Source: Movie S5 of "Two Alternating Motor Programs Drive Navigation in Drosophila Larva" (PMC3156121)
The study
The authors track single, unrestrained second-instar Drosophila larvae crawling on agar while the temperature is varied, and measure how individual body segments contract as the animals move and change direction.

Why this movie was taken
It is one of several example recordings of reorientation; this one was made during the cooling phase of a 14–16°C sine wave (2 min period). The larva (w;Mhc-GFP c110/CyO) carries GFP fused to myosin heavy chain, so its muscles fluoresce (grey); contraction concentrates the GFP and brightens a segment. A motorised stage keeps the larva in view. Right: the larva with its outline, segment boundaries (red lines) and marked points. Upper left: kymograph of fractional increase in intensity, head in the middle, left side above, right side below. Lower left: kymograph of the log of right/left segment length, head at bottom, tail at top; positive (light) means bent left, negative (dark) bent right. A red vertical line appears to mark current time. Images were acquired at 8 Hz; time axes run about 10 s. No scale bar.

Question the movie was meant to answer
Which body segments contract, on which side and when, as a larva reorients?

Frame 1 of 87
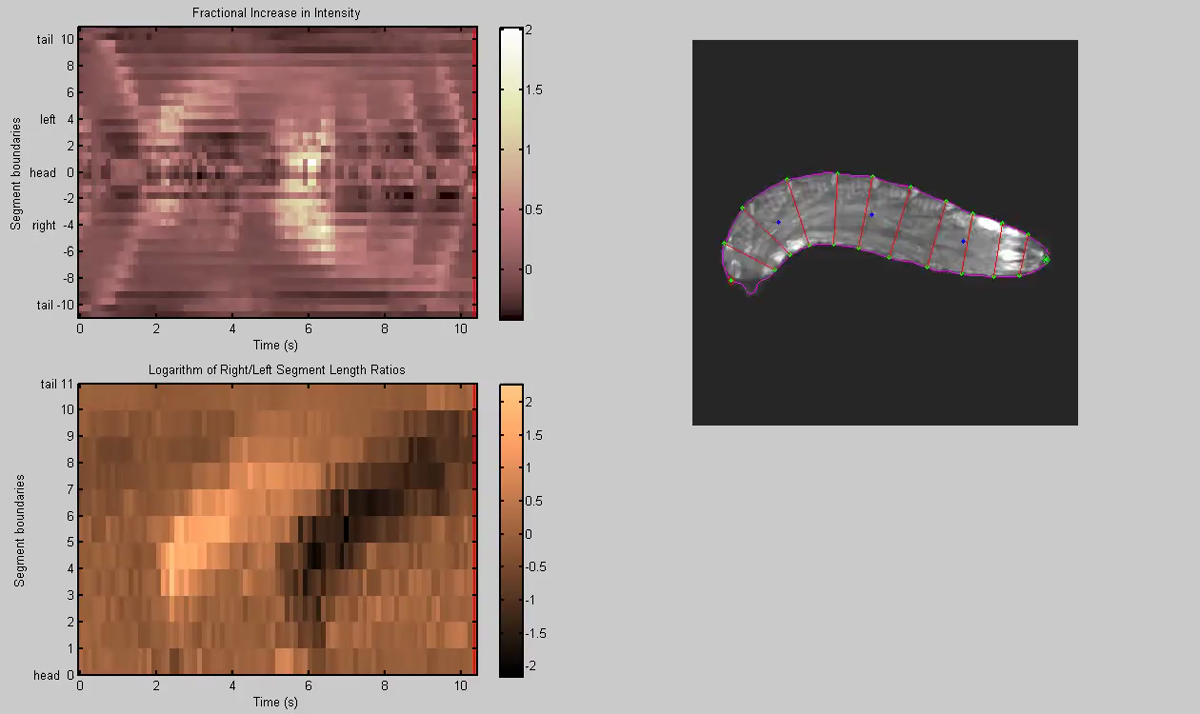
A Drosophila larva crawls with repeated sets of body-wall muscles pulling on a soft, fluid-filled body. In other work on larvae, motor circuits in the ventral nerve cord drive these muscles segment by segment, with left and right together in a tail-to-head wave for forward crawling and one side more strongly for a bend. GFP-tagged myosin heavy chain reports shortening, because contraction packs the myosin more densely. The experiment asks which segments contract, and on which side, when a cooling larva changes heading.

The time cursor stands at about 10.3 s, so this opening frame appears to show the end of the episode, after the turn. The tapered head points away from the blunt, curved tail. The trunk is nearly straight, while the rearmost segments still curve to the larva's right, with bright, shortened muscle on the inner side. This matches the negative band near the tail in the length-ratio plot, which began around segments 3–6 and moved rearward, probably as the body crawled through its bend. Bright muscle just behind the head, together with faint slanted bands on both sides late in the intensity plot, suggests a forward wave reaching the front, although anterior muscle may also simply be dense there.

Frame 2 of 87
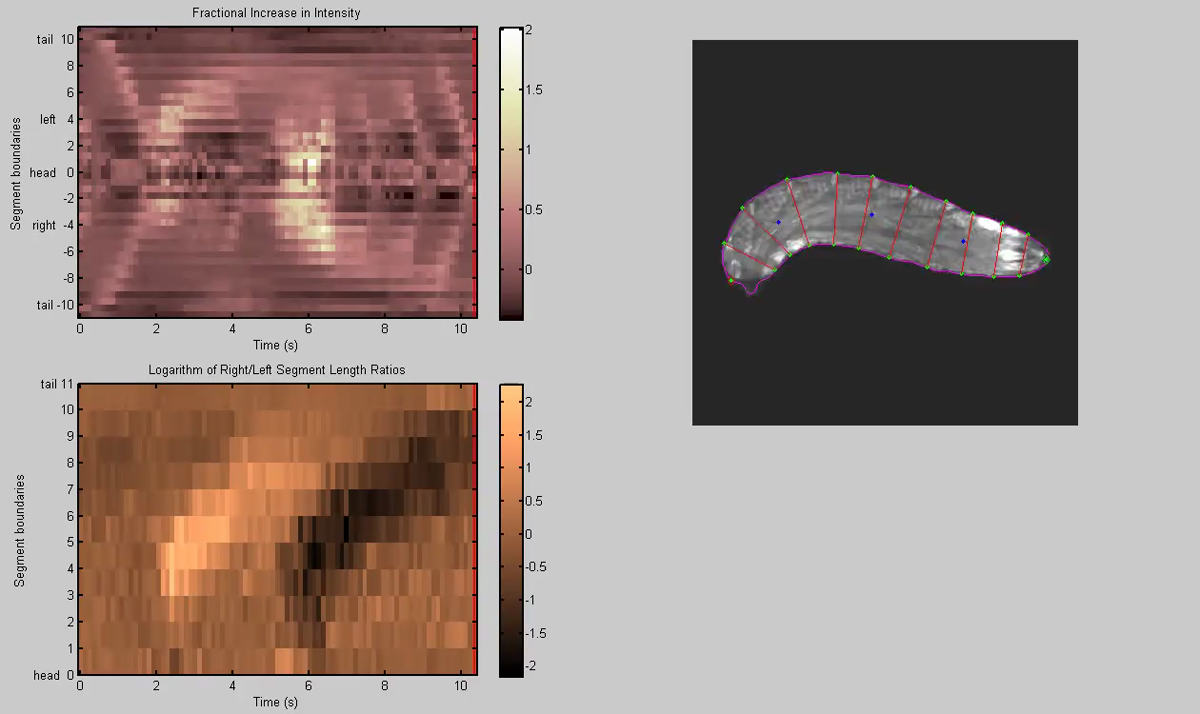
The larva does not visibly change: its posture and the myosin-GFP pattern match the previous frame, and the time cursor still stands at the end of the record. At 8 Hz, a crawling animal should shift at least slightly between exposures, so this is probably one held image rather than a larva that has paused, and it says nothing new about contraction.

The completed intensity plot does strengthen the earlier reading that forward crawling had resumed. In the last second, faint brightening on both sides runs from the rear segments toward the head, resembling the paired bands in the first 1.6 s. The strong signal at about 5–6.7 s is different: it lies in anterior segments on both sides, and reaches farther back on the right as those segments bend right. Turning therefore appears to use a sustained anterior contraction that is stronger and more extensive on one side, set between symmetric waves.

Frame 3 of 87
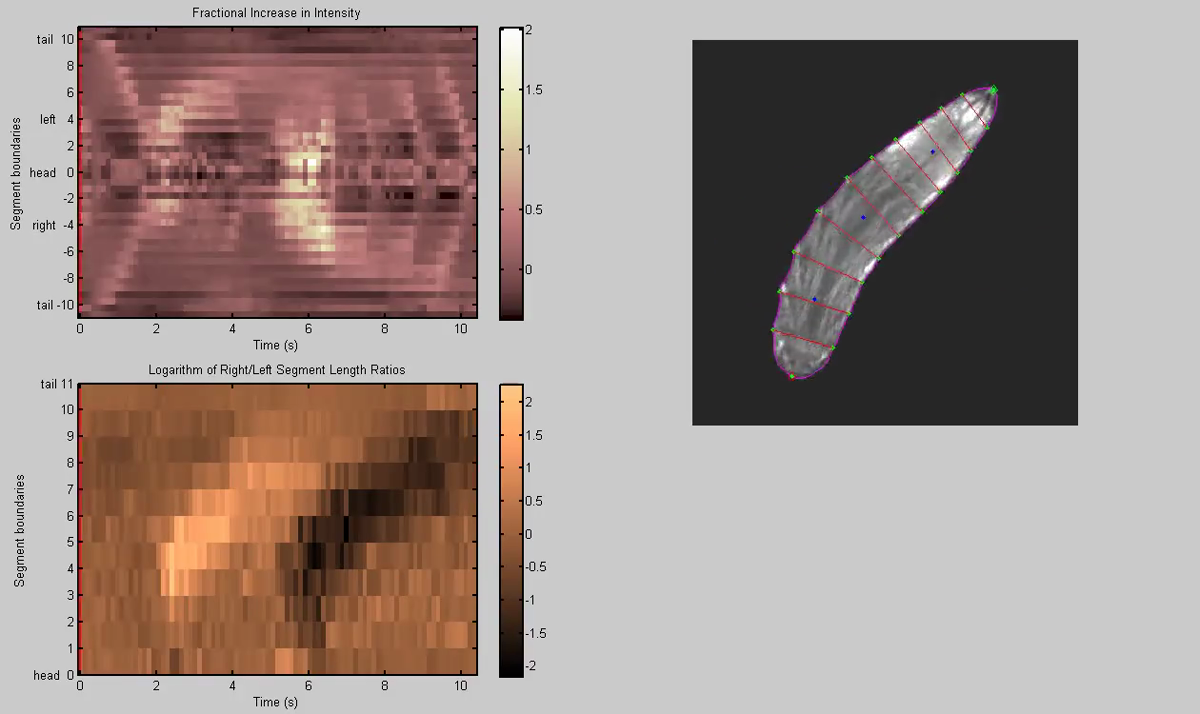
The larva is now at the true start of the episode, still crawling forward before it reorients. The time cursor has returned to 0 s, so the jump in posture is a reset to the beginning, not a movement, and confirms that the first two frames showed a held end image.

The body is almost straight, with only a slight rightward bend toward the rear, matching the near-zero length ratios at this time. Myosin-GFP is bright on both sides of several segments behind the head, while most of the trunk is dimmer. This could be a forward wave finishing at the front, or simply denser anterior muscle, since that region is also bright in the end image. The tail is not conspicuously bright; the plotted paired wave leaves it only after about 0.5 s.

Compared with the end image, the front of the body begins roughly 60° to the left, so the leftward then rightward bends give a net right turn.

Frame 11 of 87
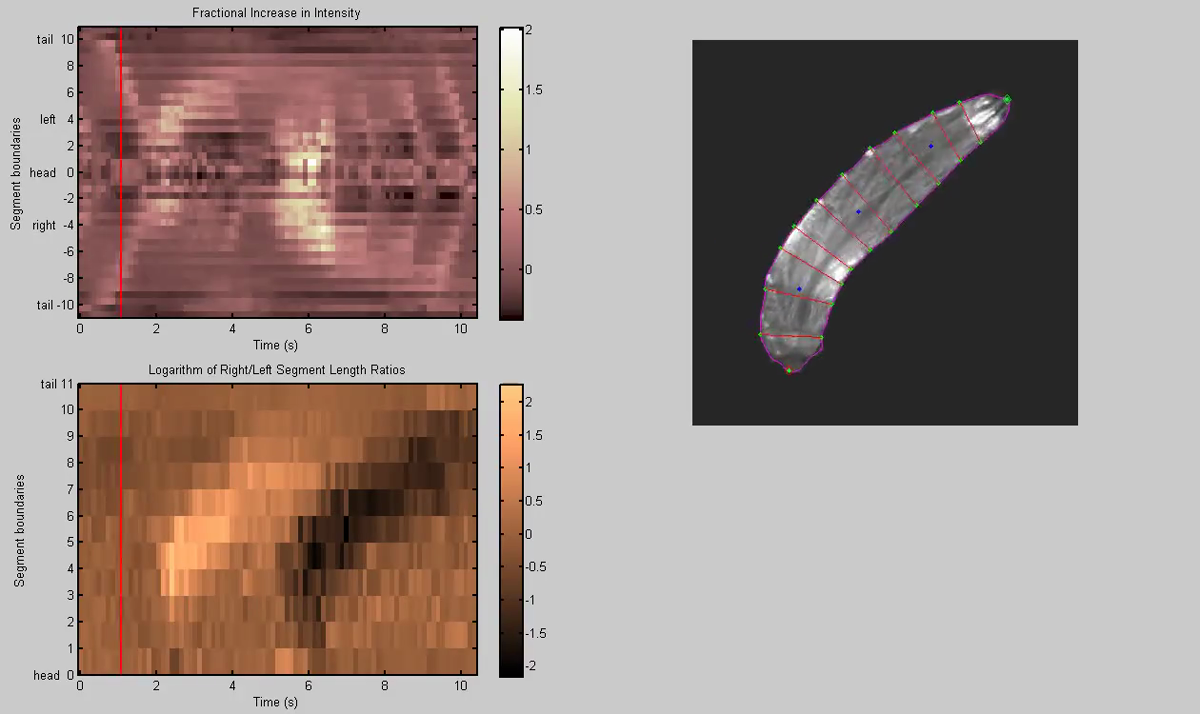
The larva is still crawling straight ahead: one forward wave ends and the next starts at the tail. The bright segments behind the head dim within the first half second, leaving only the head tip bright. That supports reading them as a wave finishing at the front, with dense muscle accounting for the tip alone.

At about 0.4–0.7 s the rearmost segments brighten and shorten on both sides. By 1.1 s the myosin-GFP peak lies several segments farther forward, where segment boundaries crowd together, while the tail segments behind have dimmed and lengthened again. Muscle therefore contracts and relaxes within a few tenths of a second, probably as motor neurons fire in sequence along the nerve cord. In other larvae, this wave carries the rear forward before passing along the trunk.

The rear curves gently rightward, yet both sides contract and length ratios stay near zero, so the bend is probably inherited from the earlier path. Turning has not begun.

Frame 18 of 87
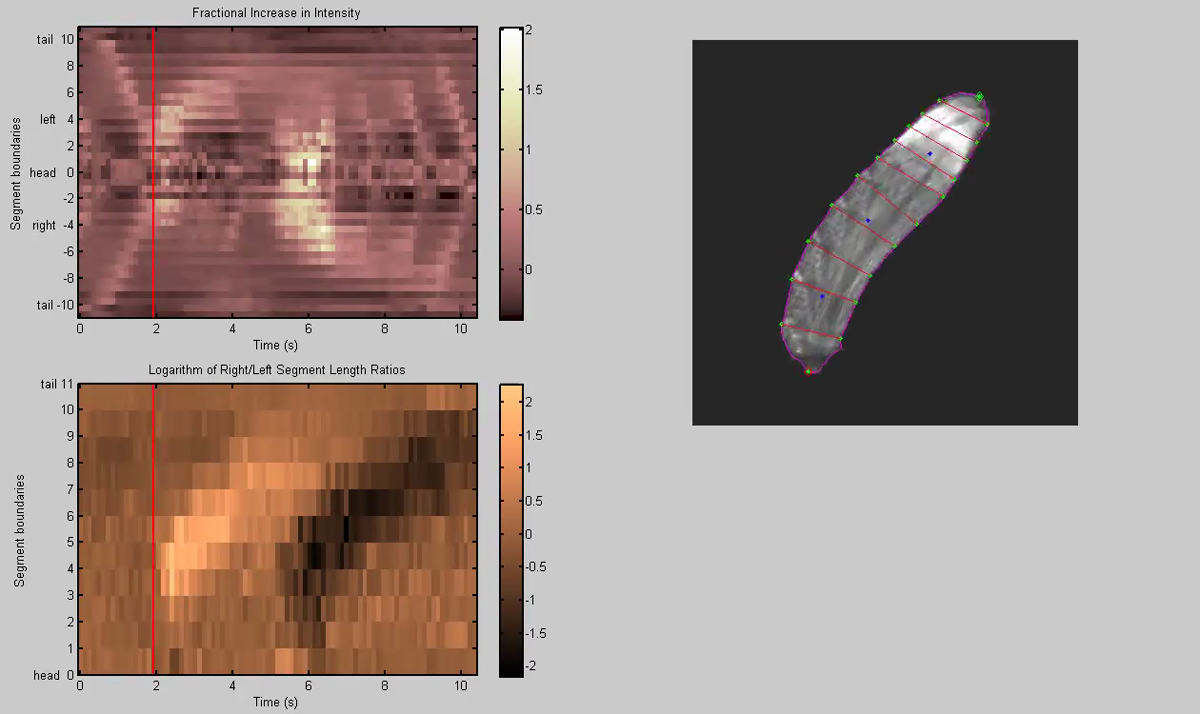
The larva completes its forward wave and, instead of relaxing its front as before, holds it contracted, the first sign of reorientation. The paired myosin-GFP peak leaves the rear-middle segments and reaches those just behind the head by about 1.6 s, while segments behind it dim and lengthen. Over the next 0.3 s, the front segments brighten strongly on both sides and crowd together, and the head becomes blunt and wide, probably because body fluid pushes the shortening wall outward.

By about 1.9 s, the head tip has begun to swing left, giving the body a slight S shape with the older right curve behind. Left and right segment lengths are still nearly equal, so this bend starts from largely symmetric contraction; the leftward length difference appears in the plot just after 2 s. Probably the wave's anterior activity is prolonged, with a left bias then added; cooling may have prompted it, but this recording alone cannot show that.

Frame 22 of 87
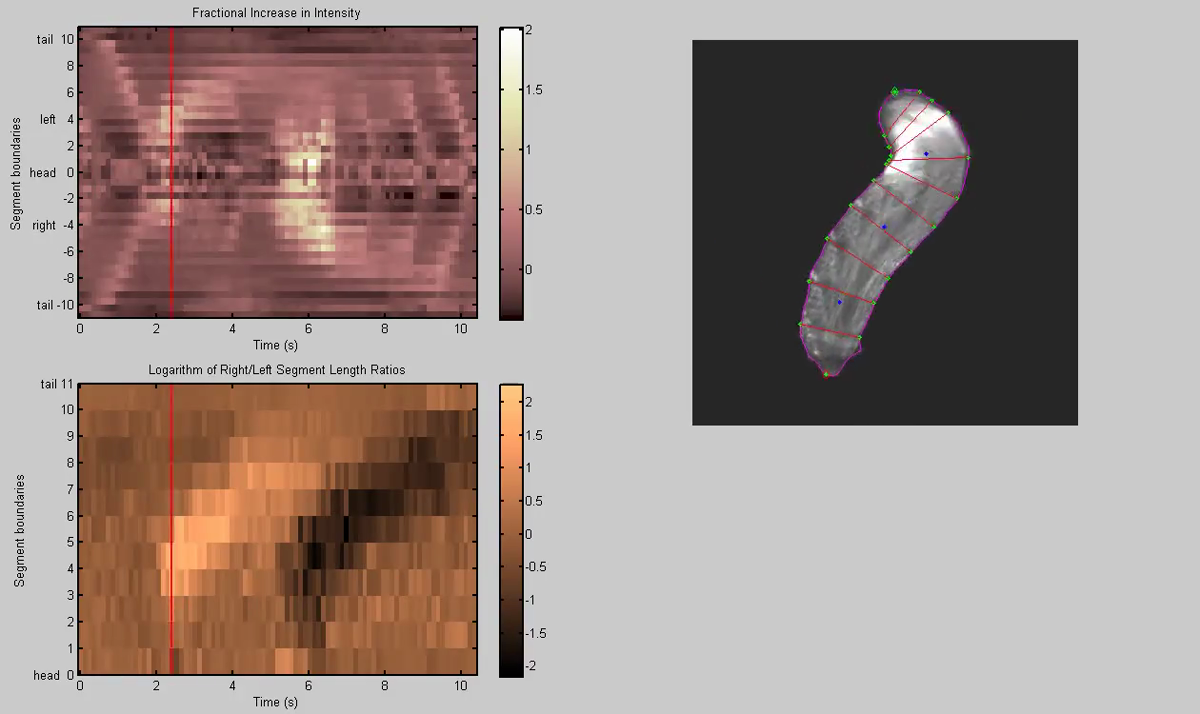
The larva converts its held front contraction into a left turn: within about half a second the head bends sharply at the segments just behind it. From about 2.1 s, the left sides of segments 3–5 shorten until their boundaries almost meet, while the right sides spread apart, and the length ratio becomes strongly positive. This supports the earlier idea of a left bias added to a largely symmetric contraction. Motor neurons probably keep driving the left muscles while the right ones relax and are stretched around the bend.

Myosin-GFP stays bright across much of the bend, including its outer side, so some right-side contraction may persist; folded, overlapping muscle could also add signal. The foremost segments dim as the head swings, suggesting they are carried passively by the bend behind them.

The trunk and tail keep their shape, and no new wave leaves the tail. Forward peristalsis is therefore suspended, leaving the rear as an anchor, probably so the head can sample a new direction.

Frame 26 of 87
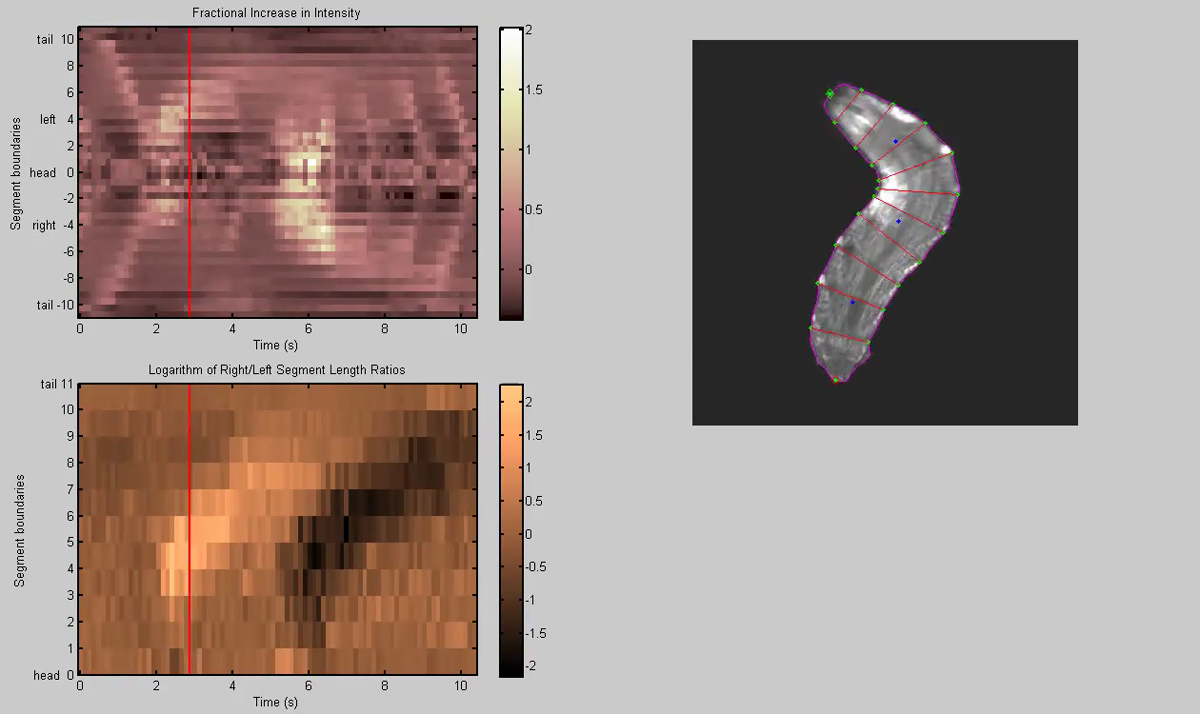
The larva now relaxes and extends its front while the left bend holds, so the head reaches out along a new heading. Over about half a second, the segments ahead of the bend lengthen and narrow and their myosin-GFP largely dims, leaving patches that are probably dense head muscle. Internal fluid pressure probably helps push the slackening front outward.

The contraction also becomes clearly one-sided. The outer, right side of the bend dims while its segments stay stretched, but the left side stays bright and crowded. This suggests the earlier outer signal was mostly leftover symmetric contraction, now relaxing, with drive persisting to left muscles.

The strongest bend moves back about one segment, from roughly segments 3–5 to 4–6, as segment 3 straightens and the left side behind it brightens. No wave leaves the tail, so this early rearward shift reflects a changing set of contracted muscles; crawling through the bend may explain only later shifts.

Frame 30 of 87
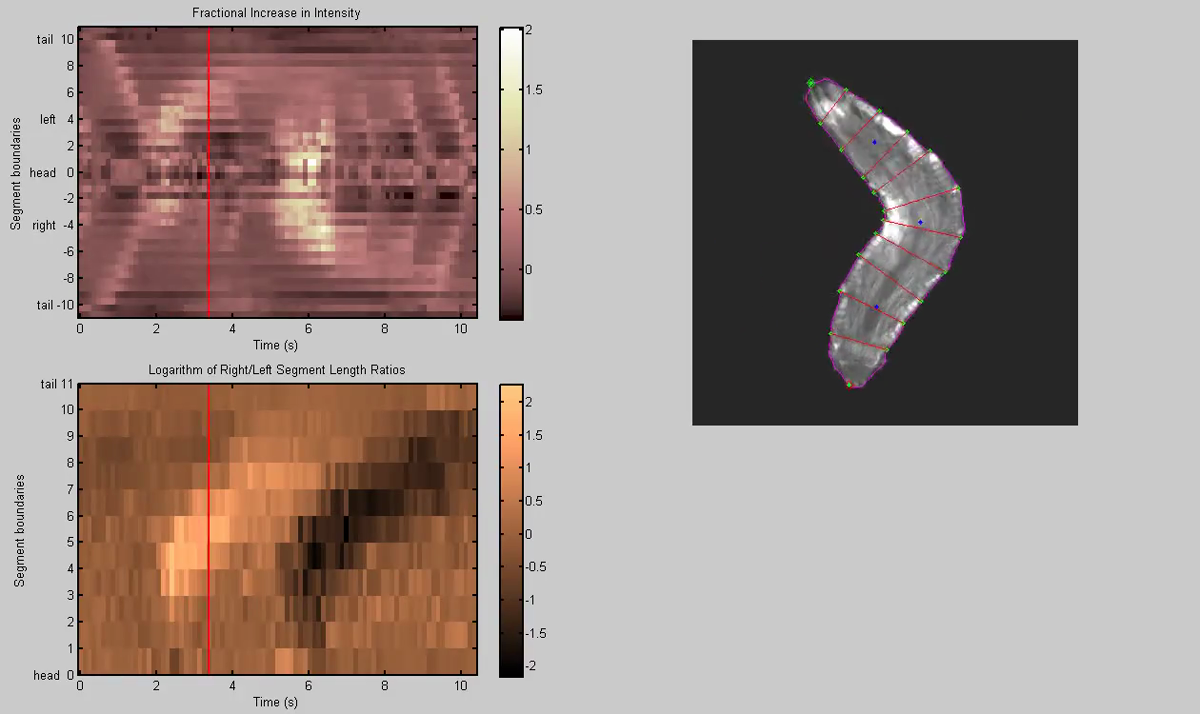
The larva lengthens its front by relaxing left-side muscle just ahead of the bend, while muscle farther back keeps the body turned. Over half a second, the left edges of segments 3–4 separate and this region straightens and narrows, so the head reaches farther forward and swings back slightly from its sharpest leftward angle. Internal fluid pressure probably extends the slackening wall.

Left muscle at the inner bend stays bright with myosin-GFP and crowded, now mainly around segments 5–6, and positive length ratios begin to reach the next segment back. The right side there remains long and comparatively dim, supporting passive stretch around a one-sided contraction. The rearward shift continues without a new tail wave, again favouring changing muscle drive, probably prolonged activity in posterior left motor neurons as anterior ones fall silent.

The old right curve near the tail eases only slightly, so the S shape persists and the rear still works as a nearly fixed base.

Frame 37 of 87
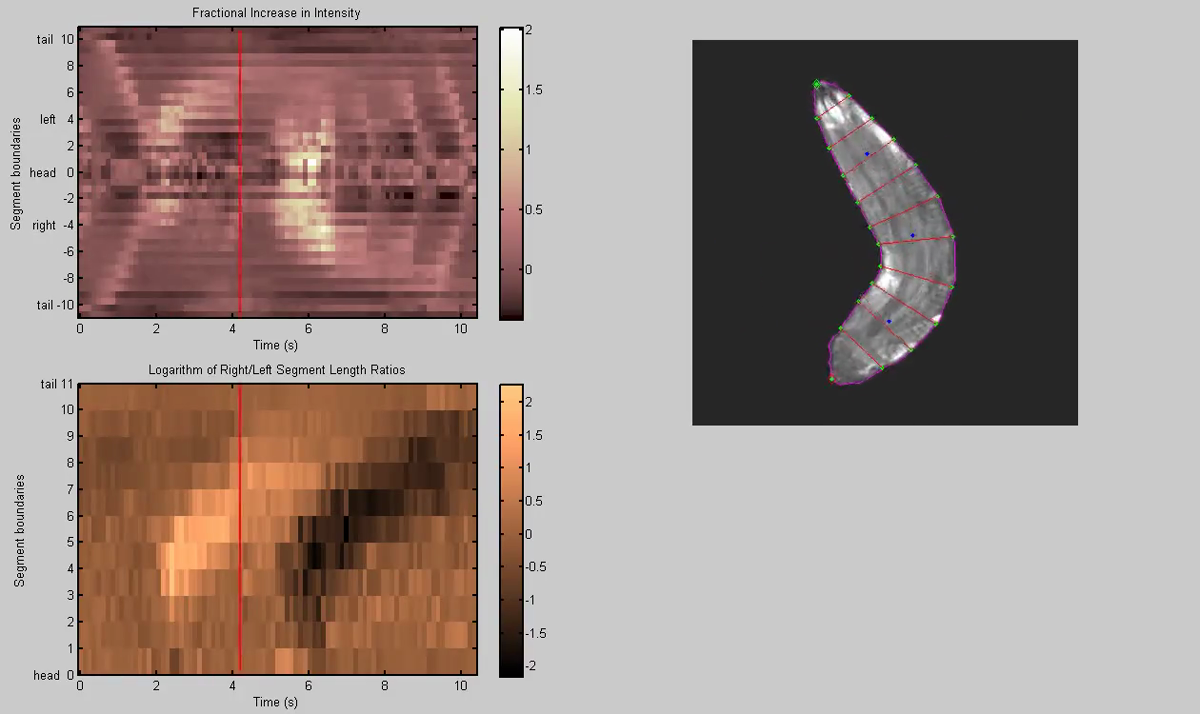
The larva sends a weak contraction forward through the segments ahead of its bend, and in the same moment the bend steps back along the trunk. For about half a second posture barely changes. At about 4.0 s, segments 2–4 shorten and their myosin-GFP brightens modestly on both sides, and by 4.2 s the brightening has reached segments 1–2. This is far fainter than the first wave and starts beside the bend rather than at the tail, so it is probably a partial forward wave, with left and right motor neurons firing together only in the straight front.

As it starts, the left sides of segments 4–6 dim and lengthen together, while those of about segments 7–9 draw together. The tail, still until now, swings left by nearly 20° within one frame, so the sharp fold becomes a broad C. The strongest bend moves from segments 5–6 to 6–7. Such an abrupt step suggests that part of the rear was released and carried round as the front pulled on it, although left muscle that stays bright around segments 6–7 shows that some one-sided contraction remains. The rear therefore stops acting as a fixed base.

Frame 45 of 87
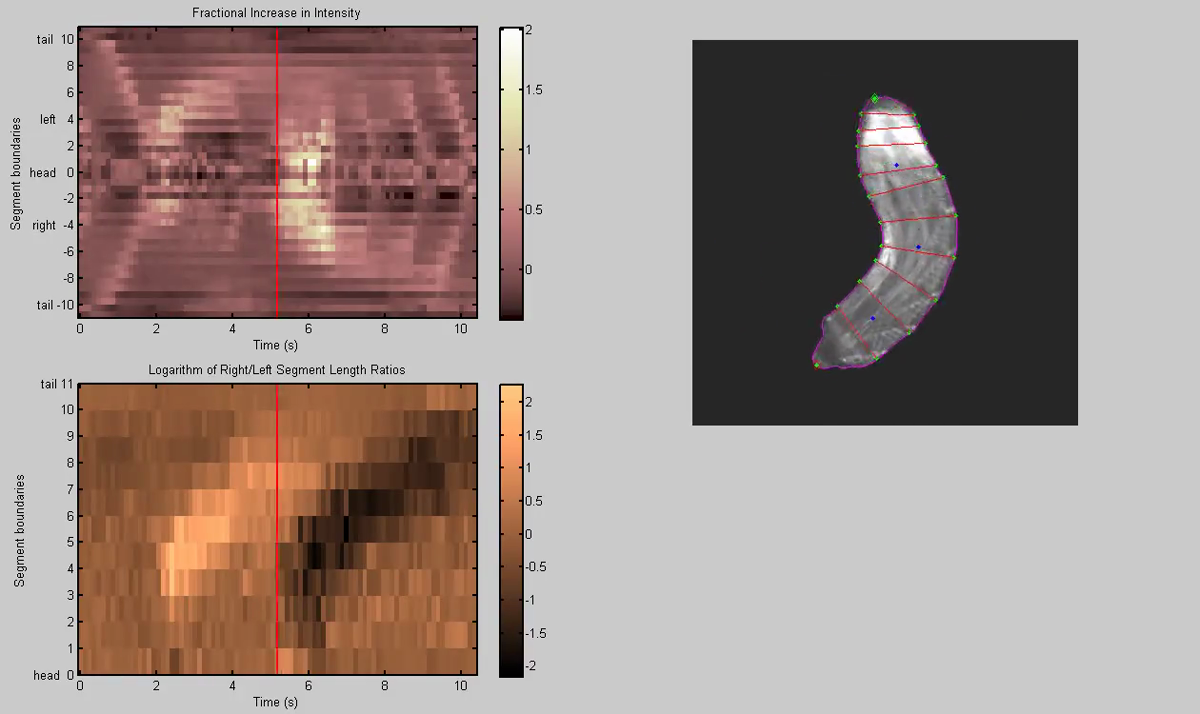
The larva begins a second front contraction, setting up another reorientation while its earlier left bend persists behind. It first holds the left C for roughly 0.6 s, but its front does not lengthen again after the weak forward contraction. Then, within about 0.3 s, segments 1–4 shorten and myosin-GFP brightens sharply across both sides, while the head becomes blunt and swings right, away from its sampled heading. Brightness rises on both sides, yet the right edges of segments 1–4 shorten by about 45% and the left by about 20%. Because the right edges had been stretched around the left bend, their length at first looks close to the left's. A right bias is therefore present within about a tenth of a second of the strong contraction, unlike in the first swing, where both sides shortened equally before the bias appeared.

No full wave from the tail immediately precedes this. The weak contraction that reached the front nearly a second earlier may have primed it, or anterior motor circuits may have started it alone; these frames cannot say.

The left sides of about segments 6–8 remain short, so front and rear hold different postures at once, consistent with segment-specific muscle control, although the rear bend may be partly passive.

